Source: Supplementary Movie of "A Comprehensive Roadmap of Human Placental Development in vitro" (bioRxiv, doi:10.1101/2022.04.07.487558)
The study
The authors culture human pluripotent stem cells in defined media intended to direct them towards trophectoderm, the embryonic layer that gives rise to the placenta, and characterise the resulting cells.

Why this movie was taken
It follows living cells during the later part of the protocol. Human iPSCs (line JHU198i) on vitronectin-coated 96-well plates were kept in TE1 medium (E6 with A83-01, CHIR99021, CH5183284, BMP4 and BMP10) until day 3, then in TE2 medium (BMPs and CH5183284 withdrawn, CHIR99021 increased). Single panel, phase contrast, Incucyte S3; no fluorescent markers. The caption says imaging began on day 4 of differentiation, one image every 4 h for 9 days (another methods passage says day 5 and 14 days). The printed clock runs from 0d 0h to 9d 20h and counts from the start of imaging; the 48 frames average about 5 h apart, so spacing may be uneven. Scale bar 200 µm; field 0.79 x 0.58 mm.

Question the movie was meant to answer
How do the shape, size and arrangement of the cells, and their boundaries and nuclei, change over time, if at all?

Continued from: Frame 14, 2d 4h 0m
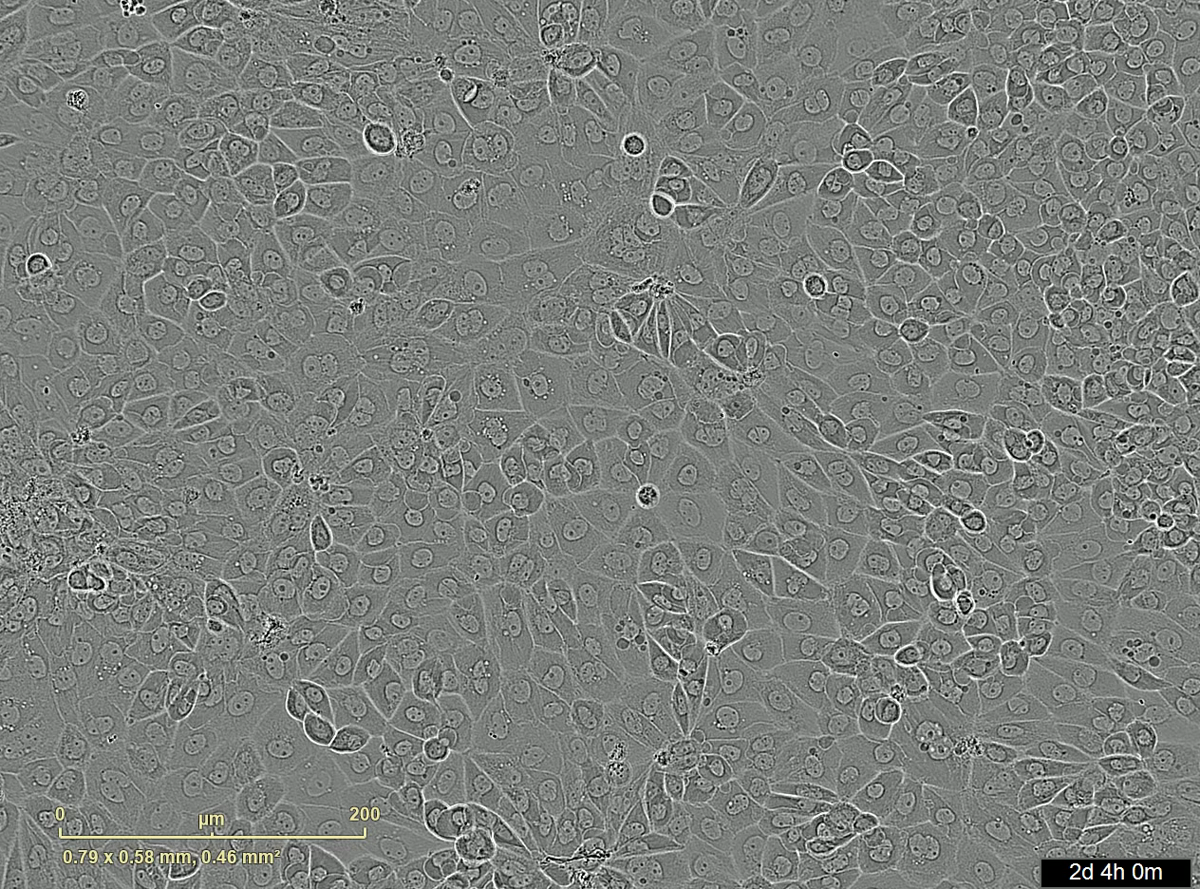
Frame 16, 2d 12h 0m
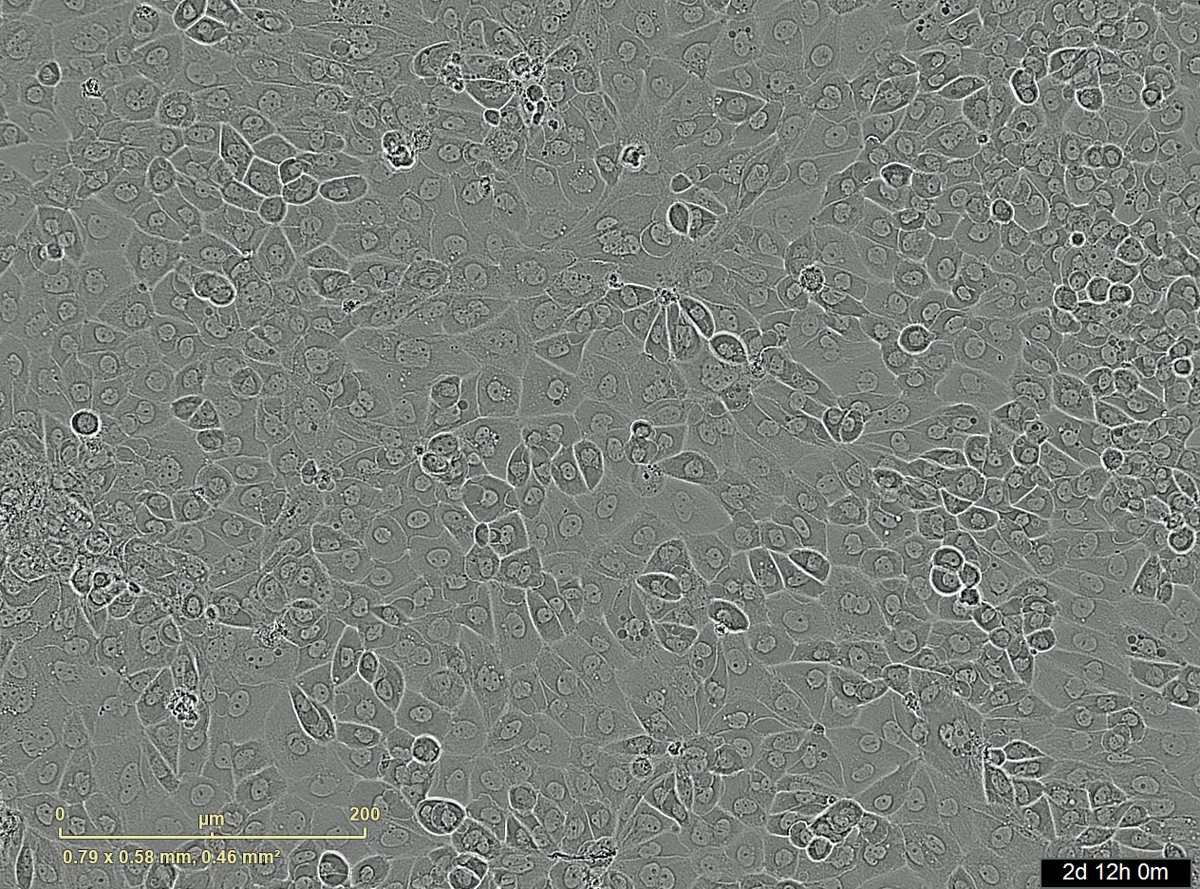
The sheet goes on gaining tension over these 8 hours, with bright cell edges covering about half as much area again by the end, while several rounded cells turn out to be dying. Above the centre, three smooth, rounded cells become granular or lobed balls, one within 4 hours and the others more clearly by 8 h. Condensation and blebbing of this kind fit apoptosis, so I was too quick to assume that most rounded cells respread; some rounding comes before death.

Neighbours respond locally. Two new foci, near the upper edge and on the lower part of the less crowded side, now hold granular fragments with elongated cells pointing at them. The older fan still surrounds its clump, so convergence need not end in prompt expulsion. The compact granular sphere has collapsed by 4 h into small granules on or within a broad, flat cell, possibly engulfed; in mouse blastocysts, trophectoderm clears dying cells this way (PMC13522565).

The granular patch at the less crowded edge becomes denser. Elsewhere the sheet remains closed, with distinct borders.

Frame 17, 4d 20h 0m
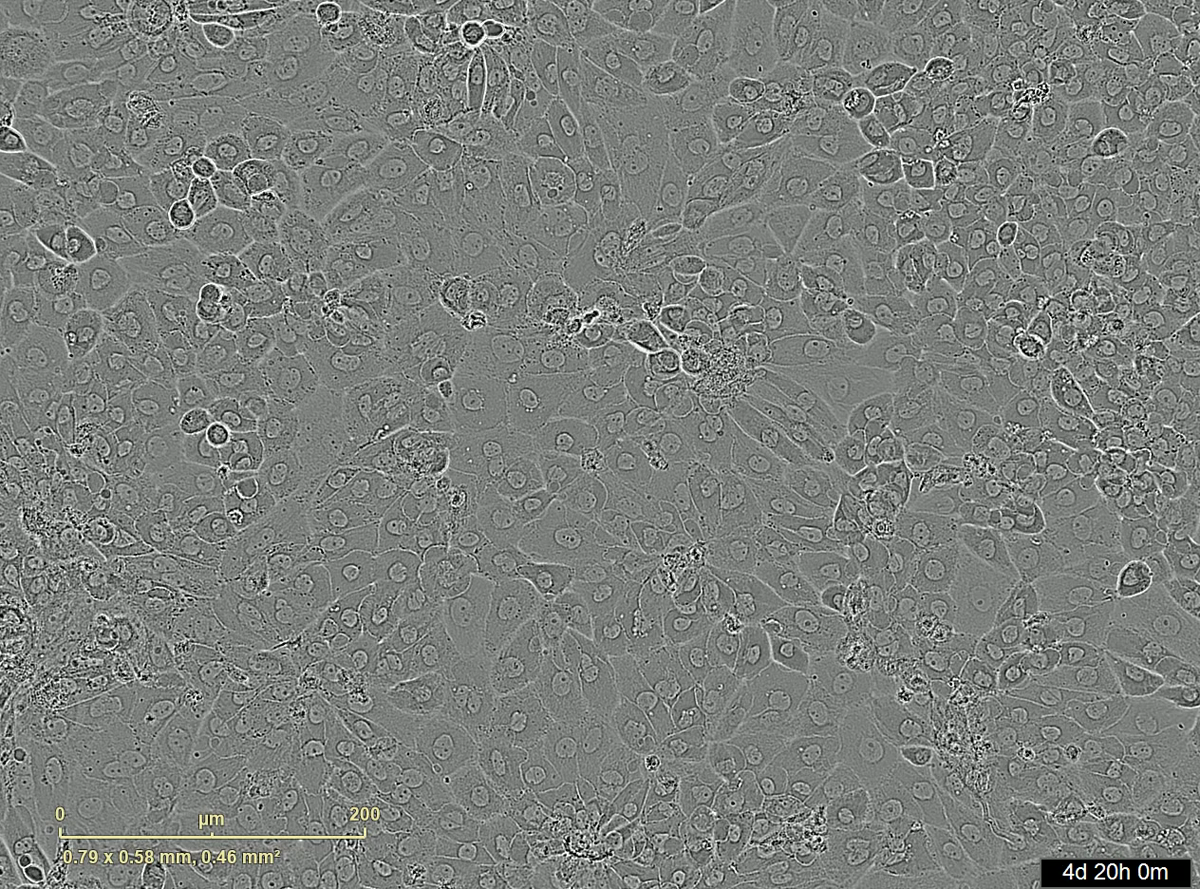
Over these 56 hours, the sheet takes on a growing load of dead or dying material but survives as an epithelium. Coarsely granular clumps, scattered at 2d 12h, now stud much of it. The focus just above the centre has become a broad granular mass with elongated cells still aimed at it, the lower-edge convergence point has gained debris, and the vacuolated cluster on the lower crowded side is now a large aggregate. Loss is probably outpacing clearance, with fragments sticking to or being engulfed by neighbours; some granular cells could instead be living and lipid-rich.

Far fewer cells stand up with bright edges, and many borders look finely beaded, so cortical tension is probably lower. With no view of the intervening hours, this could be lasting spreading or just a relaxed phase of the earlier cycle.

No open gaps appear, so survivors have probably spread or divided to replace losses. Nuclei remain oval and nucleolated; a few sit close together, but many borders persist and widespread fusion is not evident.

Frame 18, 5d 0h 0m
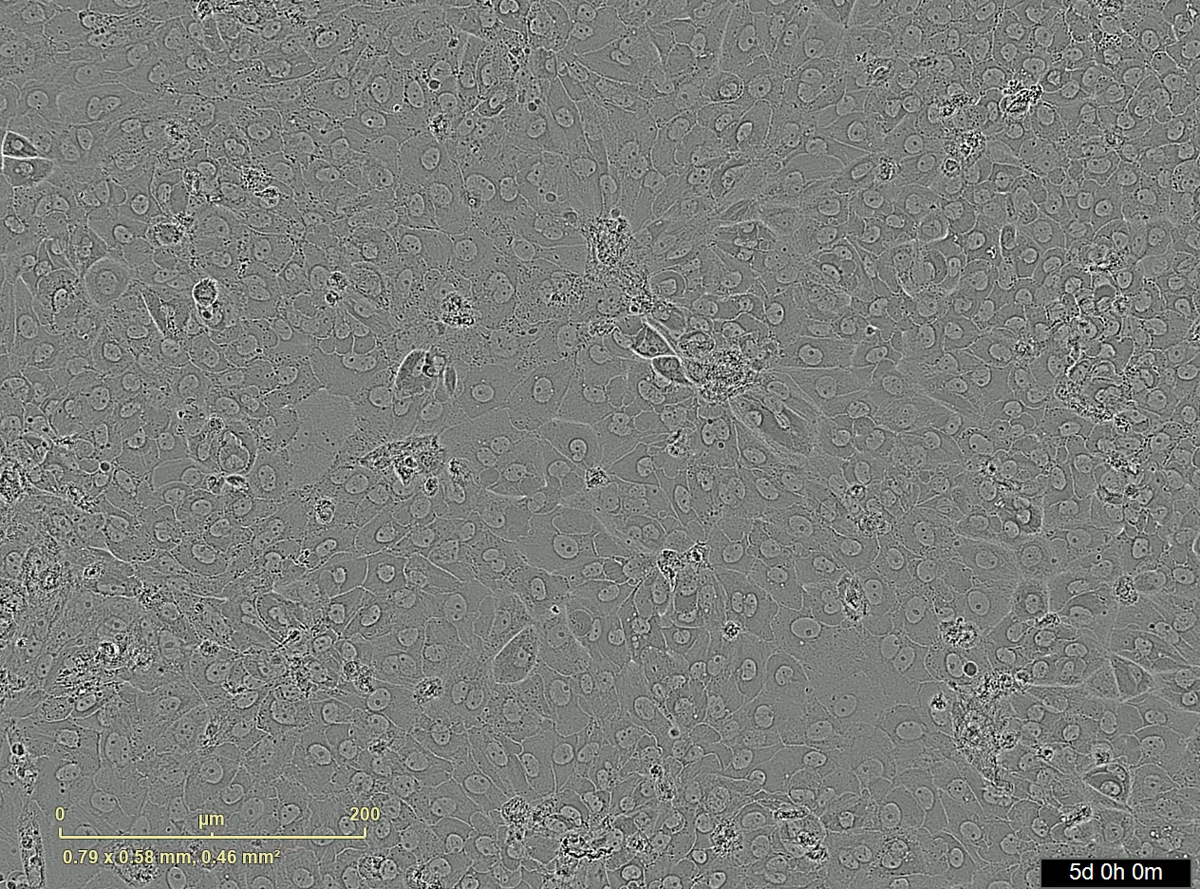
The sheet loses tension in near synchrony again, so its cells have kept the ability to relax and respread despite the accumulated death. Within 4 hours nearly all the bright-edged polygonal cells and smooth rounded cells flatten on both flanks, and borders become thin, curved or beaded, as in the two earlier collapses. This corrects my last note: at 4d 20h the sheet still had tension to lose, so it was not fully relaxed. A passing shared cue such as fresh medium still fits, though none is documented.

Two raised cells beside the central granular mass and some elongated cells pointing at it resist, so strain persists locally. One rounded pair on the flank opposite the small-celled area gives way to a coarsely granular, probably dying cell; others nearby leave flat cells or granules. A dense clump has also gathered above the central mass.

Smooth areas with few nuclei probably represent very thin, spread cells, but small gaps can't be excluded. Nuclei remain oval and nucleolated. Some sit close together, but the faint borders of a relaxed sheet make fusion hard to judge.

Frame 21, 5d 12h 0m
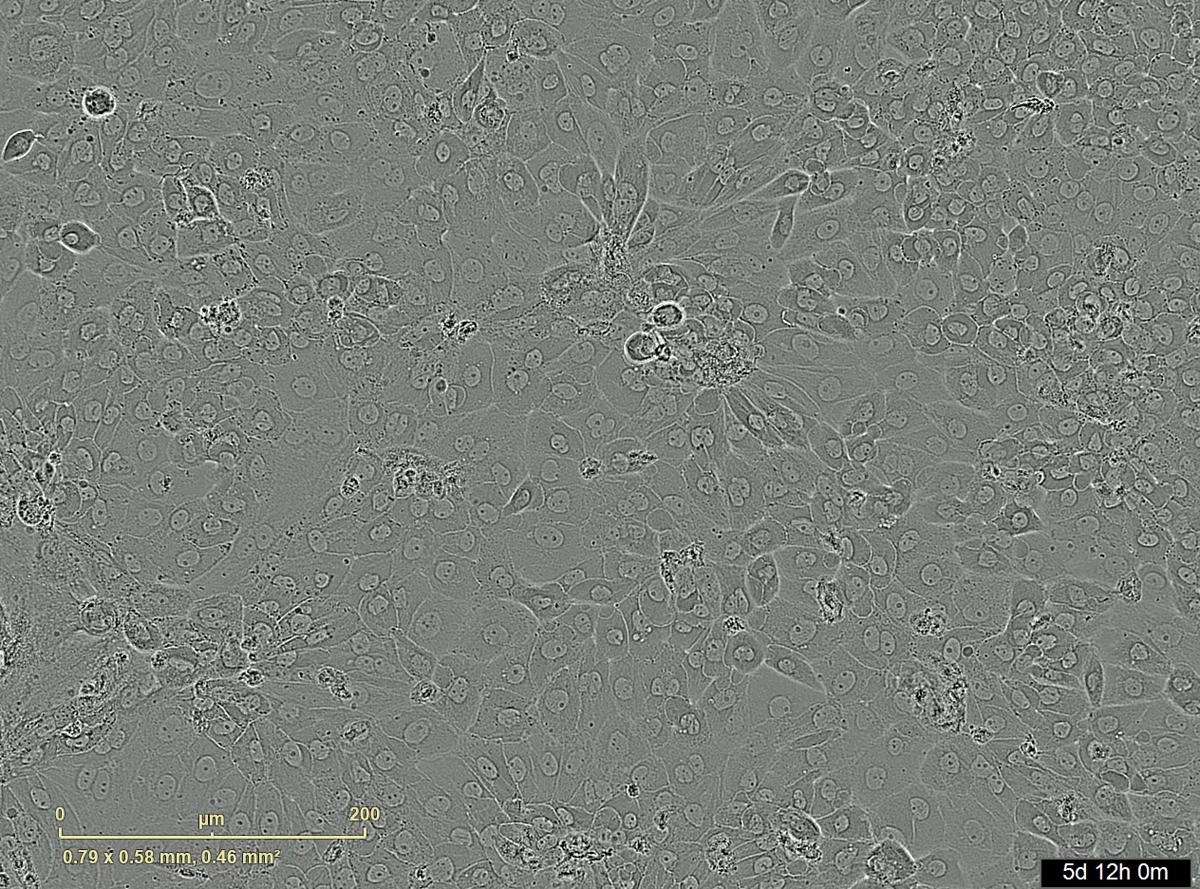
The sheet rebuilds tension a third time, but more slowly and less completely. At 4 h it is still largely flat; by 8 h raised, narrow cells return, mainly around the debris, and at 12 h bright-edged cells remain patchy. After the earlier relaxations, connected groups had re-formed by 8 h. Stretching to cover losses may leave these cells less able to reassemble cortical actomyosin, though a different starting state could also explain the lag.

Pulling is strongest around dead material: wedge-shaped cells sharpen into fans above and below the central granular mass, and another set converges on debris at the lower crowded side. Beside the central mass, the two raised cells appear to become smooth spheres by 12 h, probably detaching or dying, though mitosis is possible.

On the flank opposite the small-celled area, the site that held a coarsely granular cell at 5d 0h shows a smooth sphere at 4 h, then a blebbed granular cluster by 8 h that persists at 12 h. Blebbing and slow clearance still fit apoptosis, but smooth and granular forms can evidently alternate at one site, through one unstable cell or several, so a single look is weak evidence of death. Smooth, nucleus-poor areas persist, so small gaps remain possible. Borders still separate many nuclei; fusion is unproven.

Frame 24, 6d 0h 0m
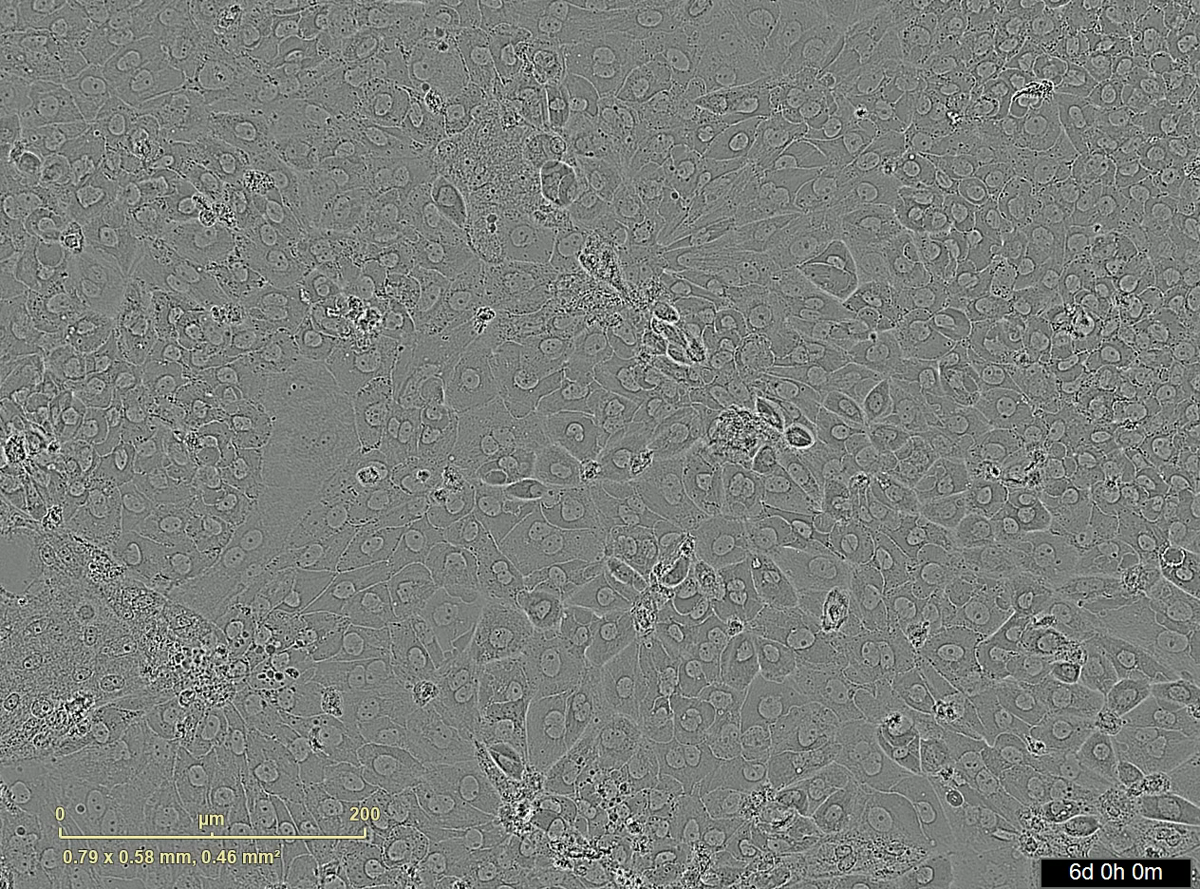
The sheet is pulling its dead material around and, at the centre, apparently tearing it apart. By 8 h, cells and debris have been drawn into one oblique strand between the two fans. By 12 h the strand has broken: a compact granular clump lies about 50 µm toward the lower fan, whose wedge-shaped cells have largely lost their stretched form. That fits a tensed strand failing and recoiling, probably driven by actomyosin.

The same 4 hours bring the start of another relaxation. By 12 h bright edges have fallen by half or more on the less crowded side and the upper crowded flank, while cells below the centre still stand up; this comes 24 hours after the last collapse and may have let the strand go.

The two smooth spheres lost that form within 4 h, becoming raised cells within the strand, which weakens my reading of them as detaching or dying.

A smooth, nucleus-poor area on the less crowded side now has a sharp, beaded edge, making a gap or a very thin spread cell likely. At the lower less-crowded side, and above the centre, broad granular areas show few internal borders; the lower one holds several nuclei. These are the best fusion candidates so far, but debris or overlapping cells could hide membranes.

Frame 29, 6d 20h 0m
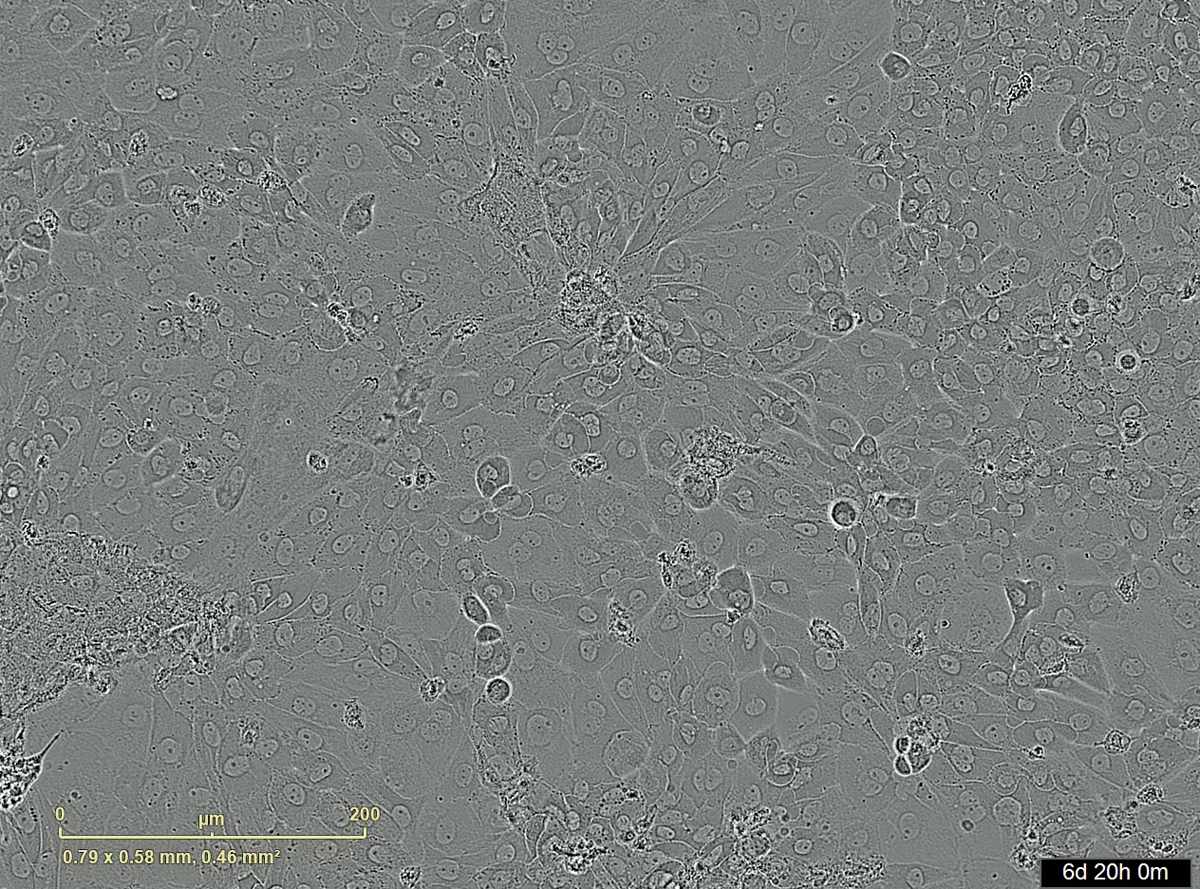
The fourth relaxation, already begun at 6d 0h, completes by 6d 4h, so its onset came about 24 hours after the third and a daily shared cue fits well. The bright-edged cells left below the centre and on the lower crowded side flatten too, but slender cells stay taut around the central debris. Recovery is again slow: raised cells remain patchy at 12 h, and smooth spheres become conspicuous only at 16–20 h. Some could be dividing, but earlier rounded cells often turned granular and died.

Dead material is being compacted. The upper central strand shortens into a dense clump ringed by narrow cells, probably through sustained actomyosin pulling. The aggregate on the lower less-crowded side becomes coarsely granular throughout, hiding its nuclei, while a ragged piece lies separated from it at the edge. This weakens my fusion reading there: death and retraction now fit better, though a degenerating syncytium can't be excluded.

The beaded edge of the nearby smooth area has faded beneath faint, textured material, probably thin cells spreading across it.

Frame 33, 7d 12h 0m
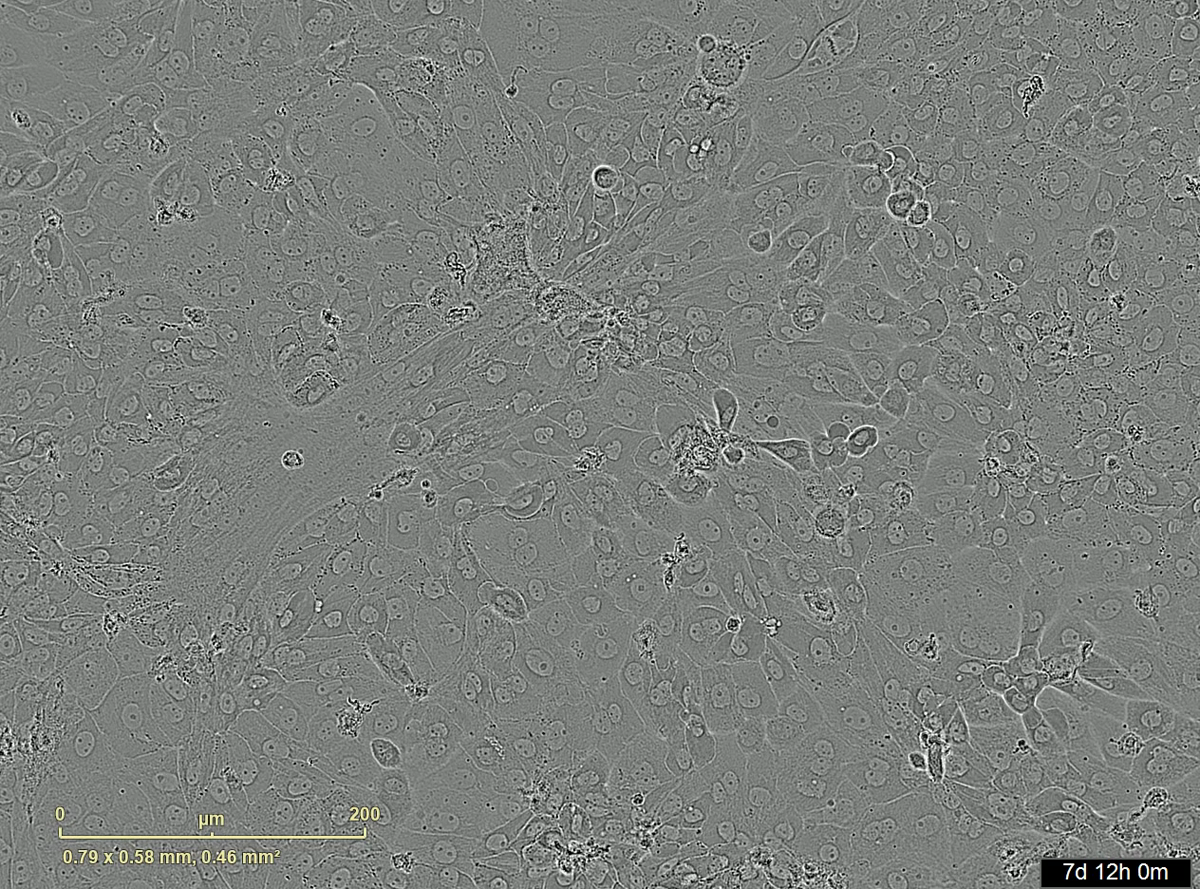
The sheet sheds its largest load of dead material as it relaxes a fifth time, about a day after the fourth relaxation began. Within 4 h the aggregate on the lower less-crowded side is almost gone, while many central raised cells and smooth spheres flatten. Loss on this scale fits detachment, perhaps helped by a medium change, better than engulfment. Flat, nucleated cells occupy the site, so much of the aggregate probably lay on top of a surviving sheet, further weakening my fusion reading there.

Nearby, a sweeping band with fine, parallel striations becomes distinct by 12–16 h, probably thin cells stretched under shared tension. The central clump loosens into a granular strand, so its compaction was not final. Recovery remains patchy, strongest in narrow cells around debris. One smooth sphere turns granular and persists for 12 h, favouring death over mitosis.

Below the centre, several nuclei share one broad, smooth territory with a traceable outer border in successive frames. This is now a better fusion candidate, though failed cytokinesis or unseen membranes remain possible.

